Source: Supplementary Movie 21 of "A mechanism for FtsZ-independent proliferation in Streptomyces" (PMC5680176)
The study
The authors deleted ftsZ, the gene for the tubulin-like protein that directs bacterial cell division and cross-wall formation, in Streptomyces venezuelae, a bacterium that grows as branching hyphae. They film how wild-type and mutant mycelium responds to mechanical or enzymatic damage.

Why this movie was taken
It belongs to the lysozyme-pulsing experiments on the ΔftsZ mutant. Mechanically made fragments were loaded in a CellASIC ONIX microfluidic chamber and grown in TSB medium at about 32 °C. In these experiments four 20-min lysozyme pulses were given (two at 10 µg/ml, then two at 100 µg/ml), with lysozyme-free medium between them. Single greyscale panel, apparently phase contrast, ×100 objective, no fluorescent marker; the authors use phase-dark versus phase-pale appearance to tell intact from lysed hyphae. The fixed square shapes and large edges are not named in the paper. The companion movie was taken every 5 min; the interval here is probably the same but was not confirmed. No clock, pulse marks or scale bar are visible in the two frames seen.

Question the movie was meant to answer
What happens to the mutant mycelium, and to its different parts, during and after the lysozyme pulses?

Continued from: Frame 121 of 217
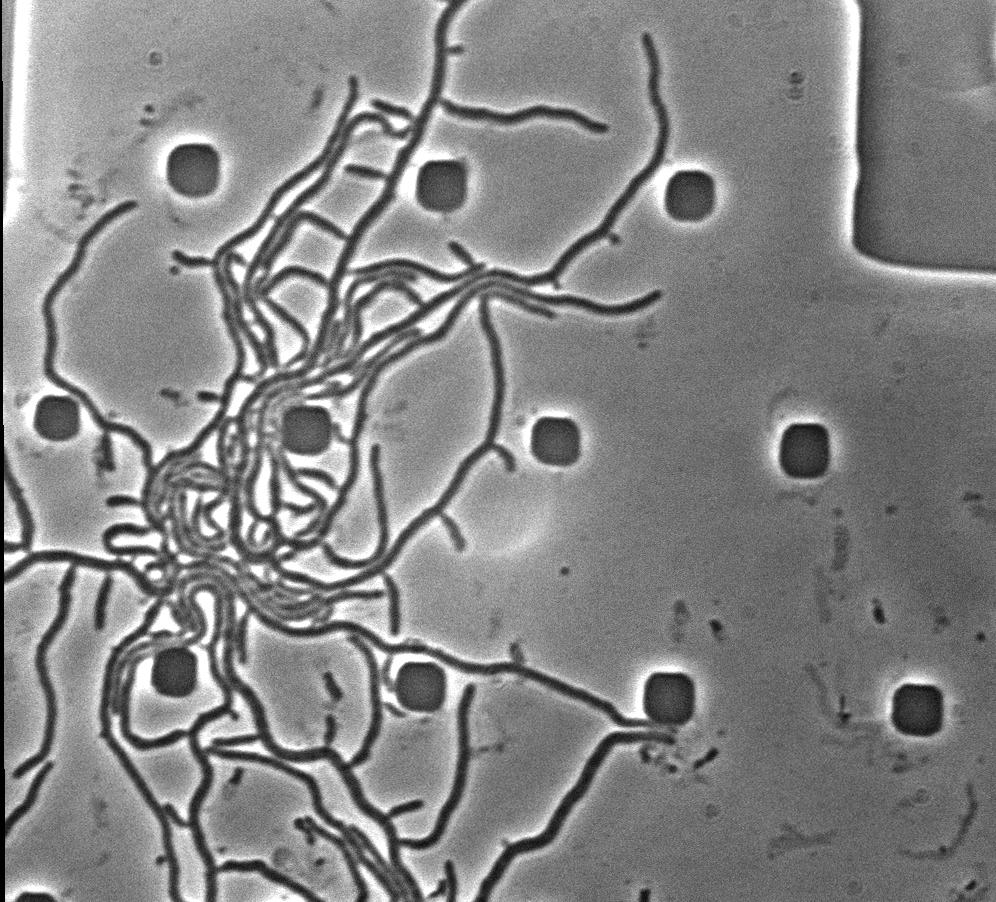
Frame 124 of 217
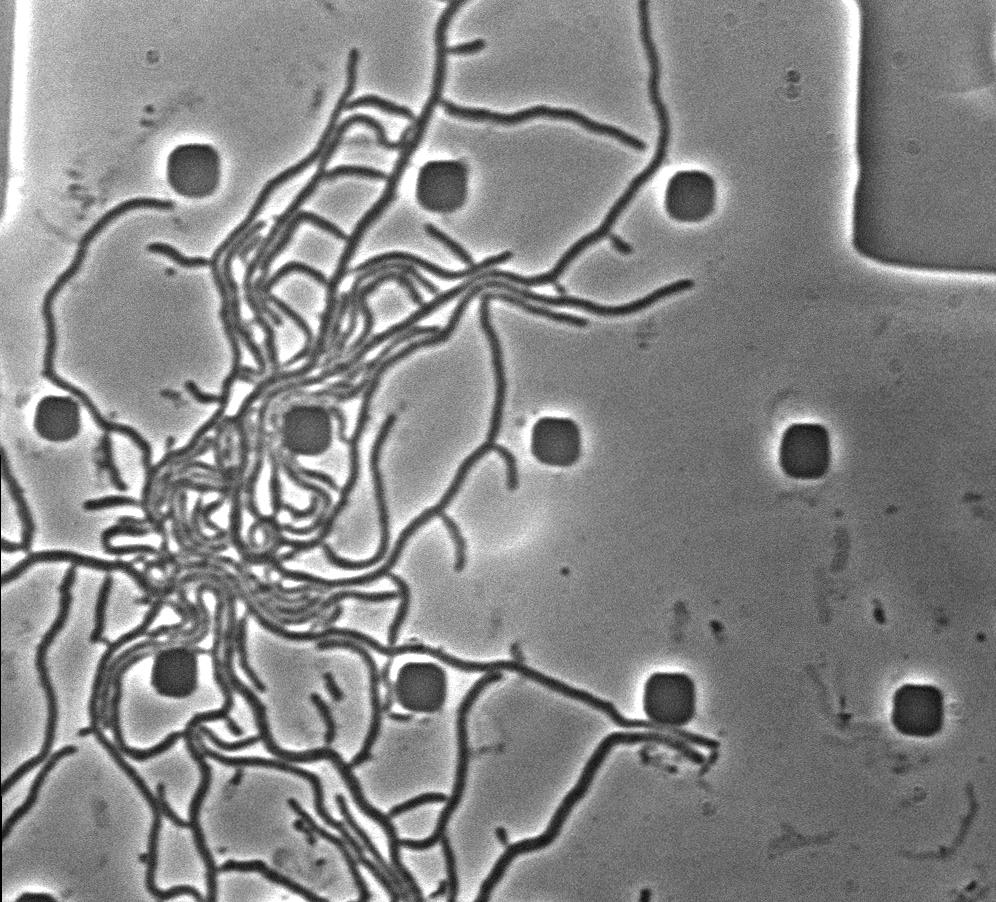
The mycelium is growing dense enough that its own extension now pushes hyphae out of place. The strands curving around the chamber post below the tangle bow outward, and the hypha running down from them shifts sideways and gains a sharp bend, while its neighbour stays put. Such local movement fits buckling: a tip or side strand still adding wall against an obstacle would compress the flexible shaft behind it, though the obstacle is not visible. My earlier statement that older hyphae stay in place therefore no longer holds everywhere.

Several side branches reach neighbouring hyphae, giving ladder-like crossings, and one turns along the hypha it met; fusion is not evident. The paired outer hyphae pass the post and begin to separate, so their alignment was temporary. Free leaders keep their pace, and new buds appear, including one where the displaced bundle bends.

Established hyphae remain phase-dark; lysis is still not visible.

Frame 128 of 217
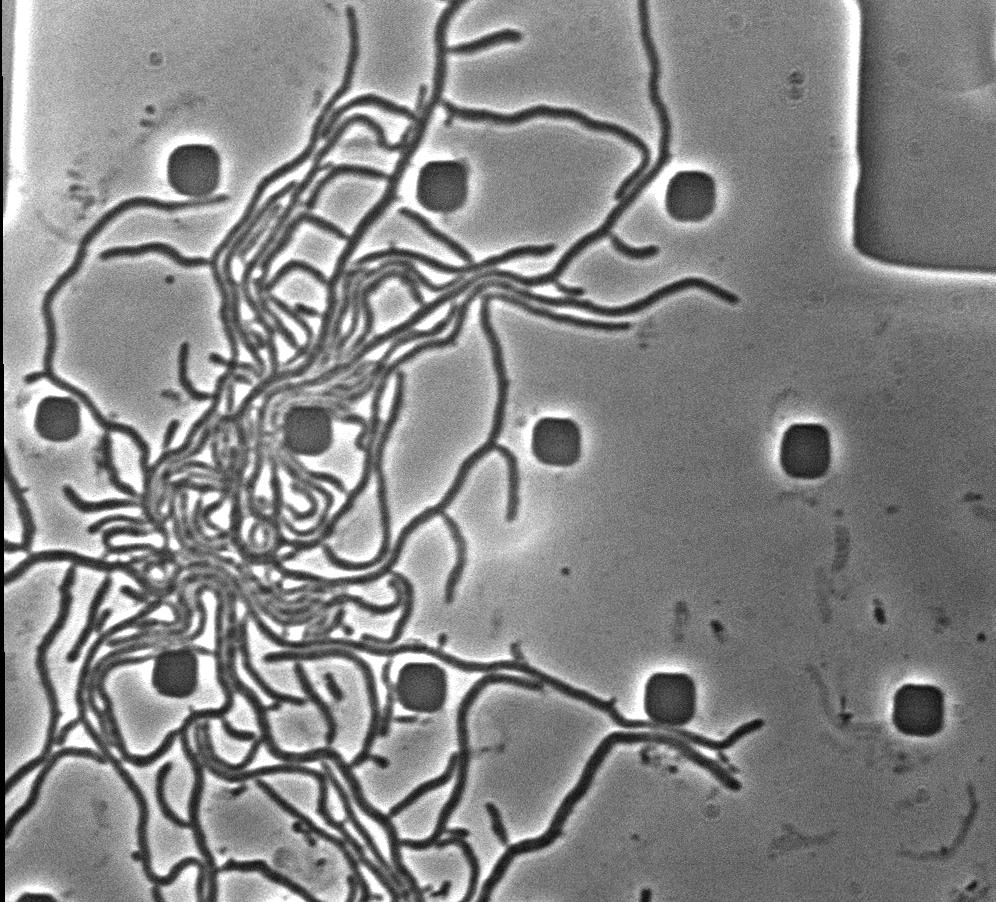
The mycelium now shows repeatedly that a hypha in its path redirects a tip without stopping it. The side branch crossing toward the outer rising hypha bends sharply on arrival and grows back along that shaft toward its base. Another hypha coming up from below turns onto the long outer hypha and runs beside it. Tip wall synthesis evidently continues while the obstacle sets the direction; fusion is not evident.

The three branches of the arching hypha's neighbourhood are no longer equally slow: its two lower branches now advance at about two-thirds of the leaders' pace, suggesting maturing tips or better precursor supply.

Inside the lower loop, a short strand roughly doubles in length beside a sheared rod that stays fixed. The strand is probably a side branch of the loop: it first appeared as a bud against the inner edge of the hypha at a bend, its base stays there, and only its far end advances. The sheared rod therefore remains inert, probably because it is dormant or dead, while a tip next to it grows in the same medium.

Strands near the lower posts bow farther, consistent with buckling. Hyphae stay phase-dark, with no visible lysis.

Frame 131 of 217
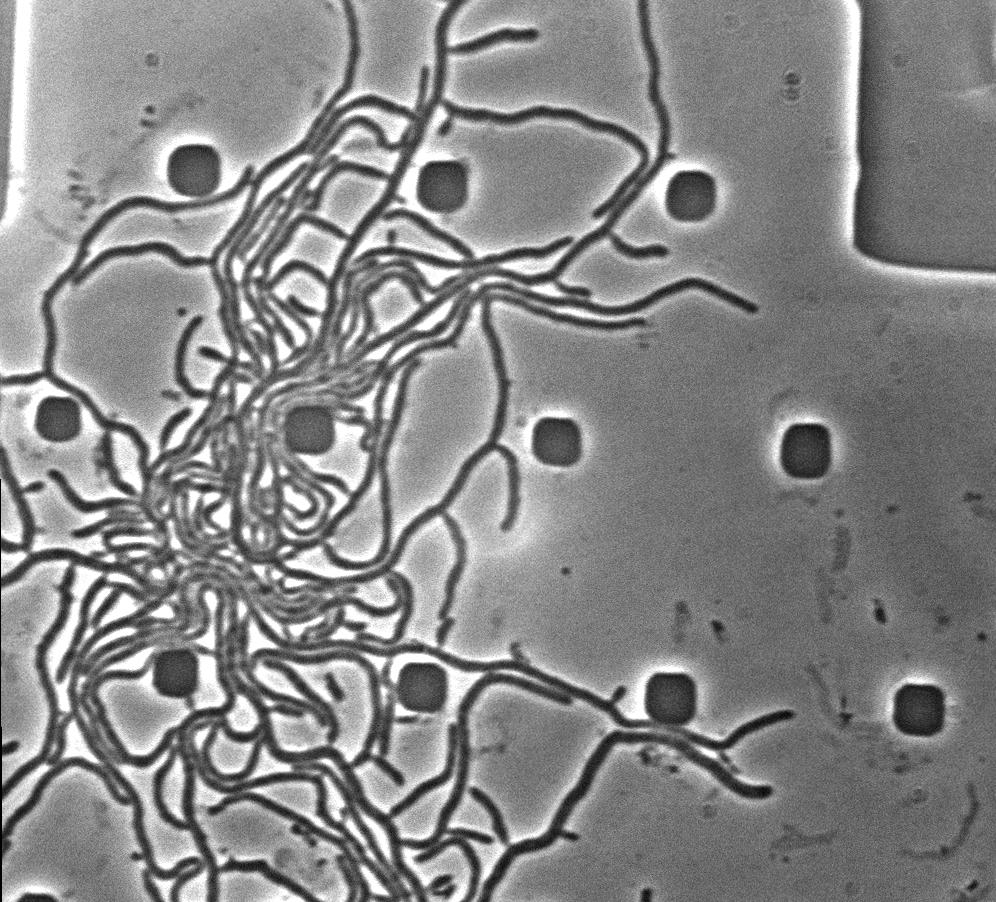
One part of the mycelium abruptly stops growing while the rest keeps filling in. The long upper-right leader holds its pace of about one hyphal width per frame until frame 129, gains a little less by frame 130 and then stops. The side branch following the rising hypha and the branches of the arching hypha stop within a frame or two of it. Tips that stop so nearly together, several of them facing open medium, point to a shared cause, perhaps lost turgor or wall synthesis across connected cytoplasm. Lysozyme could be involved, but no pulse is marked.

Elsewhere the mycelium grows into itself. The upper-left hypha passing under its chamber post reaches the main bundle and turns up alongside it, and a side branch from that bundle bends down along the same hypha farther back. Both tips turn on arrival without stopping, so steering by contact still explains these encounters. The lower-right leaders also keep about one hyphal width per frame, and buds open on older wall behind them.

In the lower bundle, a strand bows away from its neighbours into a nearly closed ring, mostly by frame 130. Such fast, whole-shaft movement fits buckling from continued wall insertion in a confined strand. Stopped and growing hyphae alike stay phase-dark, so open lysis is not visible.

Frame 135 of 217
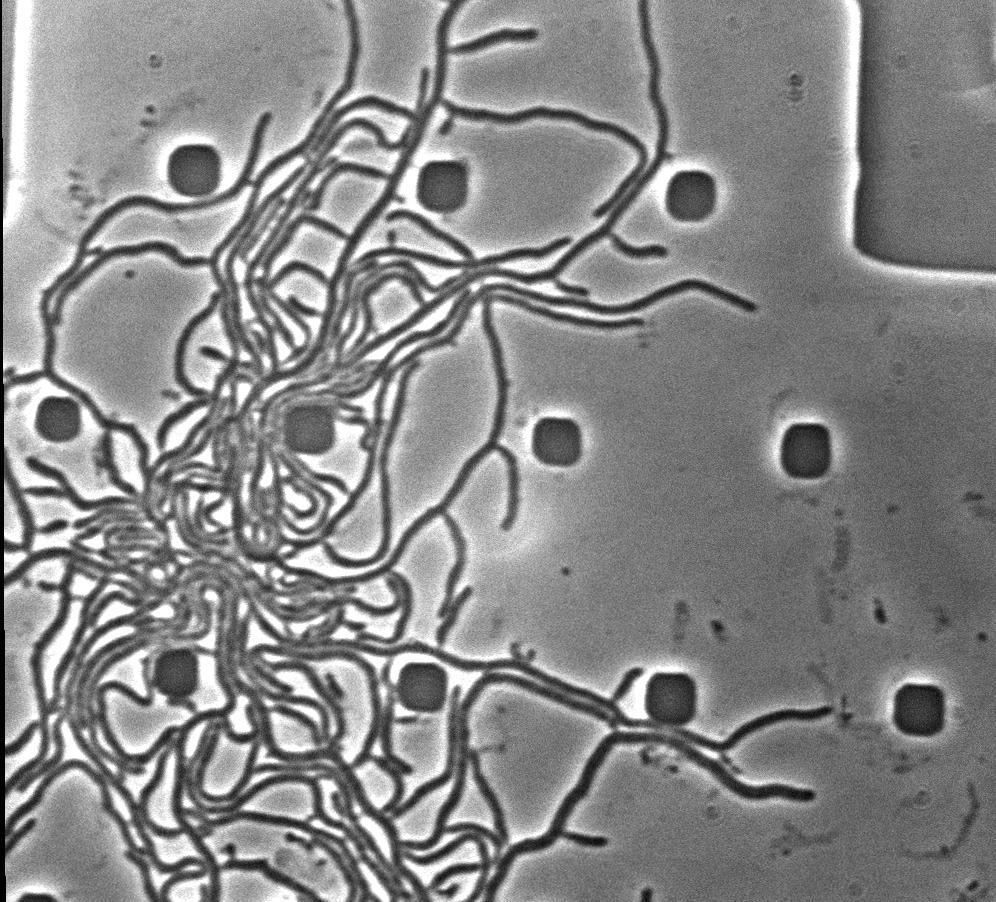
The arrest in the upper right persists while the rest of the mycelium continues. The outer leader, the side branch following the rising hypha, and the arching hypha's branches hold essentially the same tip positions throughout. The lower-right leaders, by contrast, still extend, although the one from the tangle slows near the end, and buds behind them become short branches. One rising branch now passes alongside the arching hypha's motionless descending branch.

A lasting stop at so many tips suggests that they share cytoplasm, as expected without FtsZ cross-walls, and that this network has lost turgor or wall synthesis, perhaps through a breach out of view. Local starvation is less likely, because these tips face open medium. The arrested hyphae remain phase-dark, so overt lysis is not visible; lysozyme may be involved, but pulse timing is unknown.

In the lower bundle, the ring stretches into a long loop, supporting buckling by continued wall insertion. Upper-left tips also keep extending.

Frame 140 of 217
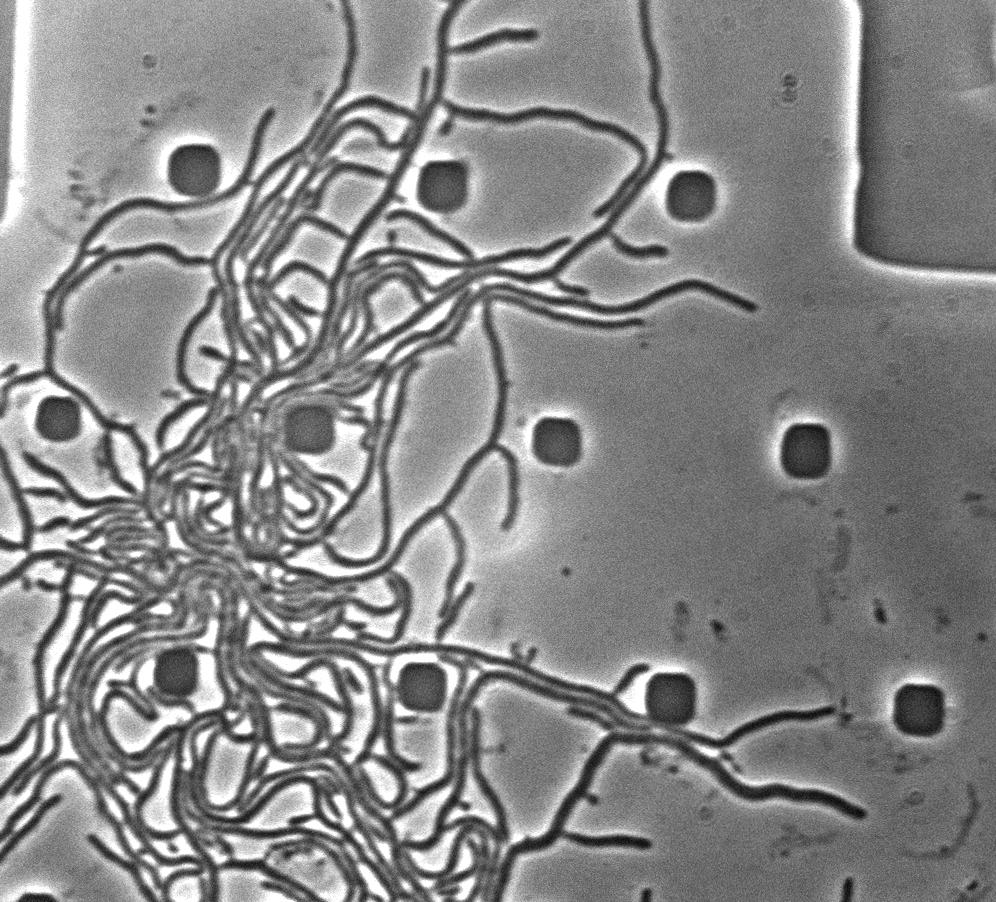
The mycelium now separates into growing and arrested systems that share the same medium, so the cause of arrest is probably internal. Every upper-right tip stays fixed, and the lower-right leader coming from the tangle now almost stops too. The leader entering from below, which runs beside it, still gains about one hyphal width per frame. That hypha's side branch keeps nearly the same pace, a new bud opens, and another branch grows back along the arrested neighbour. Contact without fusion would keep their cytoplasms separate; debris just ahead of the stopped tip may also contribute.

The arrested hyphae neither pale nor thin, which weakens my suggestion of an open breach. Halted wall synthesis or partial turgor loss behind an intact envelope fits better, and the cause remains unknown. The upper-left tip creeps forward only slightly, so that region is slowing.

Around the lower-left post, strands pack into a broad arc and an inner strand folds into a hairpin, as expected if continued wall insertion buckles confined hyphae. No lysis is visible.

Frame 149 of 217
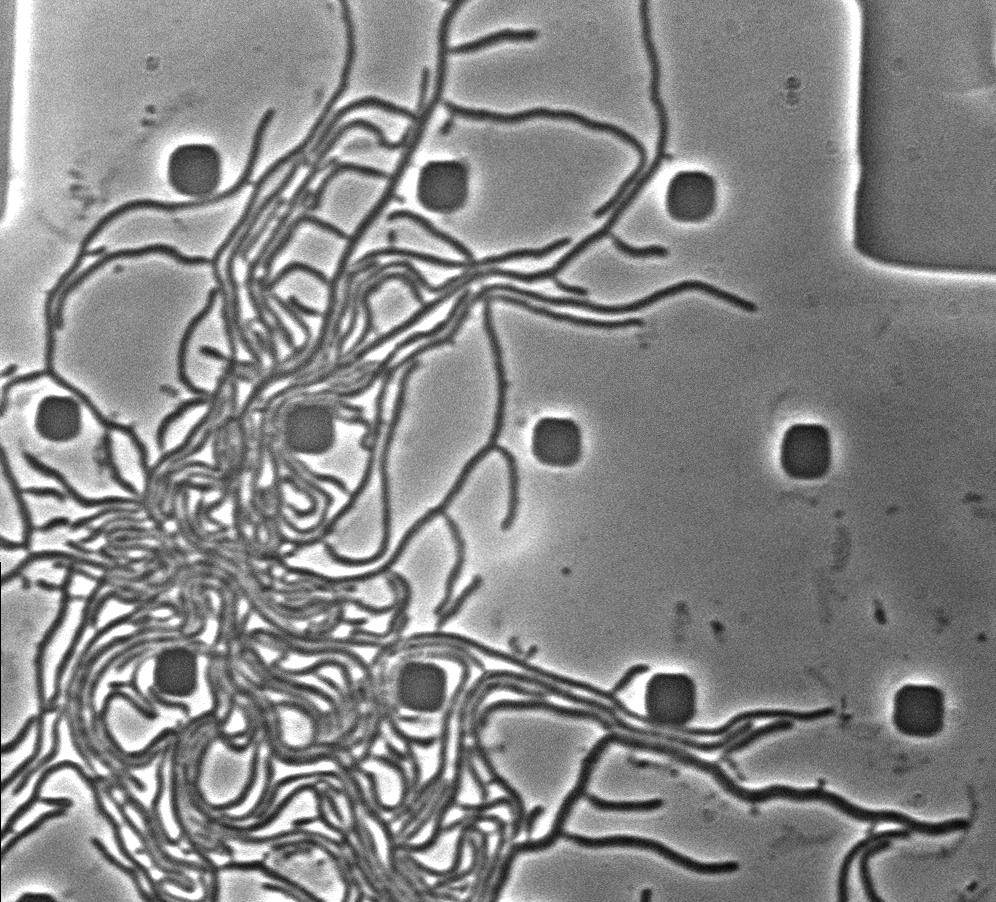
The growing system is now mechanically reshaping the arrested one. Every upper-right tip stays fixed, the upper-left tip has also stopped, and so has the leader from the tangle. The leader from below and its side branch still advance about one hyphal width per frame, and its bud has become a branch. Another branch runs beside the stopped leader, whose base shifts sideways while its tip stays put. Growth and arrest side by side in the same medium strengthen the case for an internal, network-specific cause.

At the post below the tangle, a strand threads over the top and the previously straight hypha above it bows outward, as if wedged aside by wall-building neighbours. The lower loops also pack tighter, consistent with continued insertion in confinement. Hyphae newly entering from below bend along the active leader on meeting it; fusion is not evident.

The arrested hyphae remain phase-dark, so overt lysis is still absent and lysozyme's role is unknown.

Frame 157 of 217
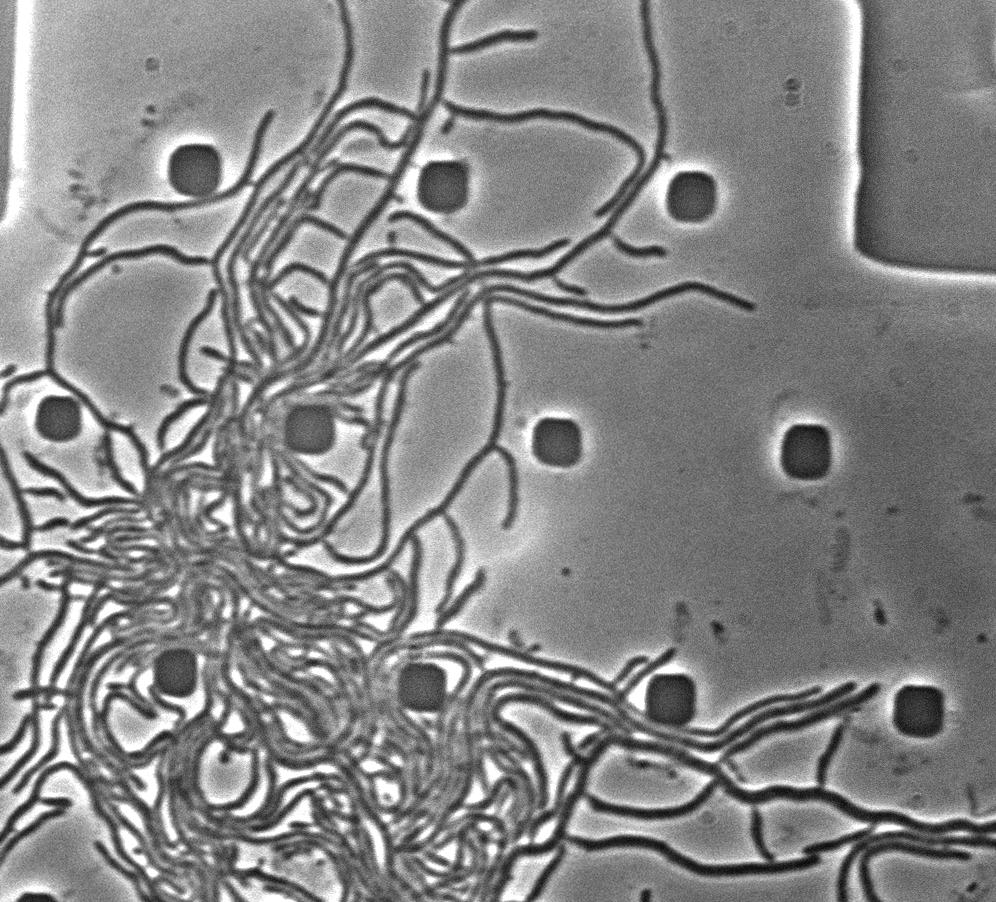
The mycelium is now growing almost entirely from one side, and its active hyphae are building a lattice around and against the stalled ones. The leader from below leaves the field while two buds on its older wall become branches. One reaches the side branch below it, which still advances about one hyphal width per frame, and an oppositely directed branch now nearly meets that side branch's tip. Another branch curves up to the leader. None of these contacts shows fusion.

The stopped leader from the tangle is pushed sideways as growing neighbours pass its tip, so it behaves as a passive, flexible tube. In the lower tangle, strands fold and pack into overlapping layers, as continued wall insertion in confinement would produce. One strand there frees its tip and grows up to the arrested arching hypha.

All upper-right and upper-left tips remain fixed. Their hyphae look greyer, and some look thinner, than the active ones, but much of that difference was already there when growth stopped and it hardly deepens here. It therefore gives no clear sign of ongoing cytoplasm loss; focus or hyphal thickness could account for it. Growth can evidently stay arrested for a long time behind an envelope that still holds its contents. None empties, and lysozyme's role remains unknown.

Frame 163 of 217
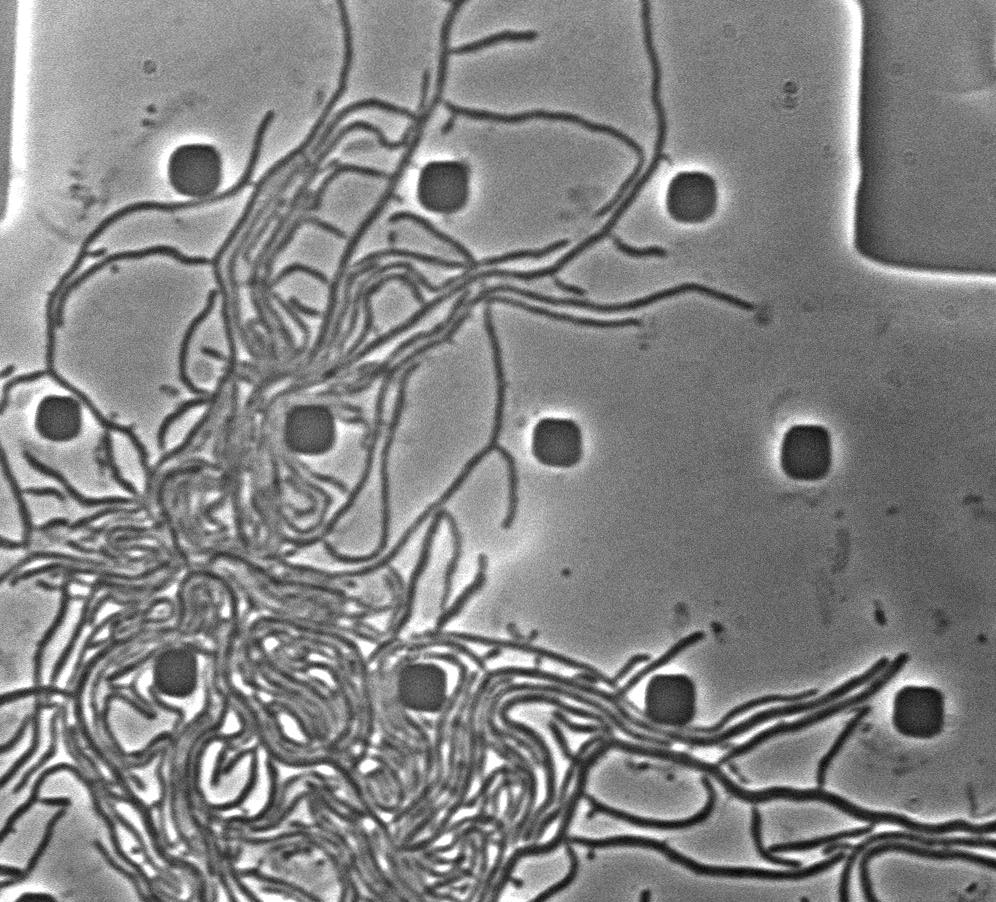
The growing part of the mycelium now stops in its turn, and the long-arrested part begins to pale. At the edge, the two hyphae beside the stopped leader advance until about frame 160 and then hold position. Growth throughout the lower network falls away over the next two or three frames. Before this stop, a strand in the lower tangle folds into a tight hairpin near the post, a knob inside the pale ring becomes a long hooked branch, and the branch below the leader bows into an almost closed oval, as wall insertion in confinement would produce. The bud-derived branch also reaches the side branch and turns along it without evident fusion.

A nearly simultaneous stop in hyphae that had outgrown the first arrest suggests an external trigger, and a lysozyme pulse is a reasonable guess, though none is marked. The stop is not complete: the short branch beside the arrested descending branch still adds about one and a half hyphal widths, bending as it extends.

Upper-right and upper-left tips remain fixed, and several of their hyphae lose contrast slightly. By the end, faint grey material lies beside the longest upper-right tip and near another arrested tip. It could be leaked cytoplasm or drifting debris; because the hyphae keep their outlines and none abruptly empties, lysis is still unproven.

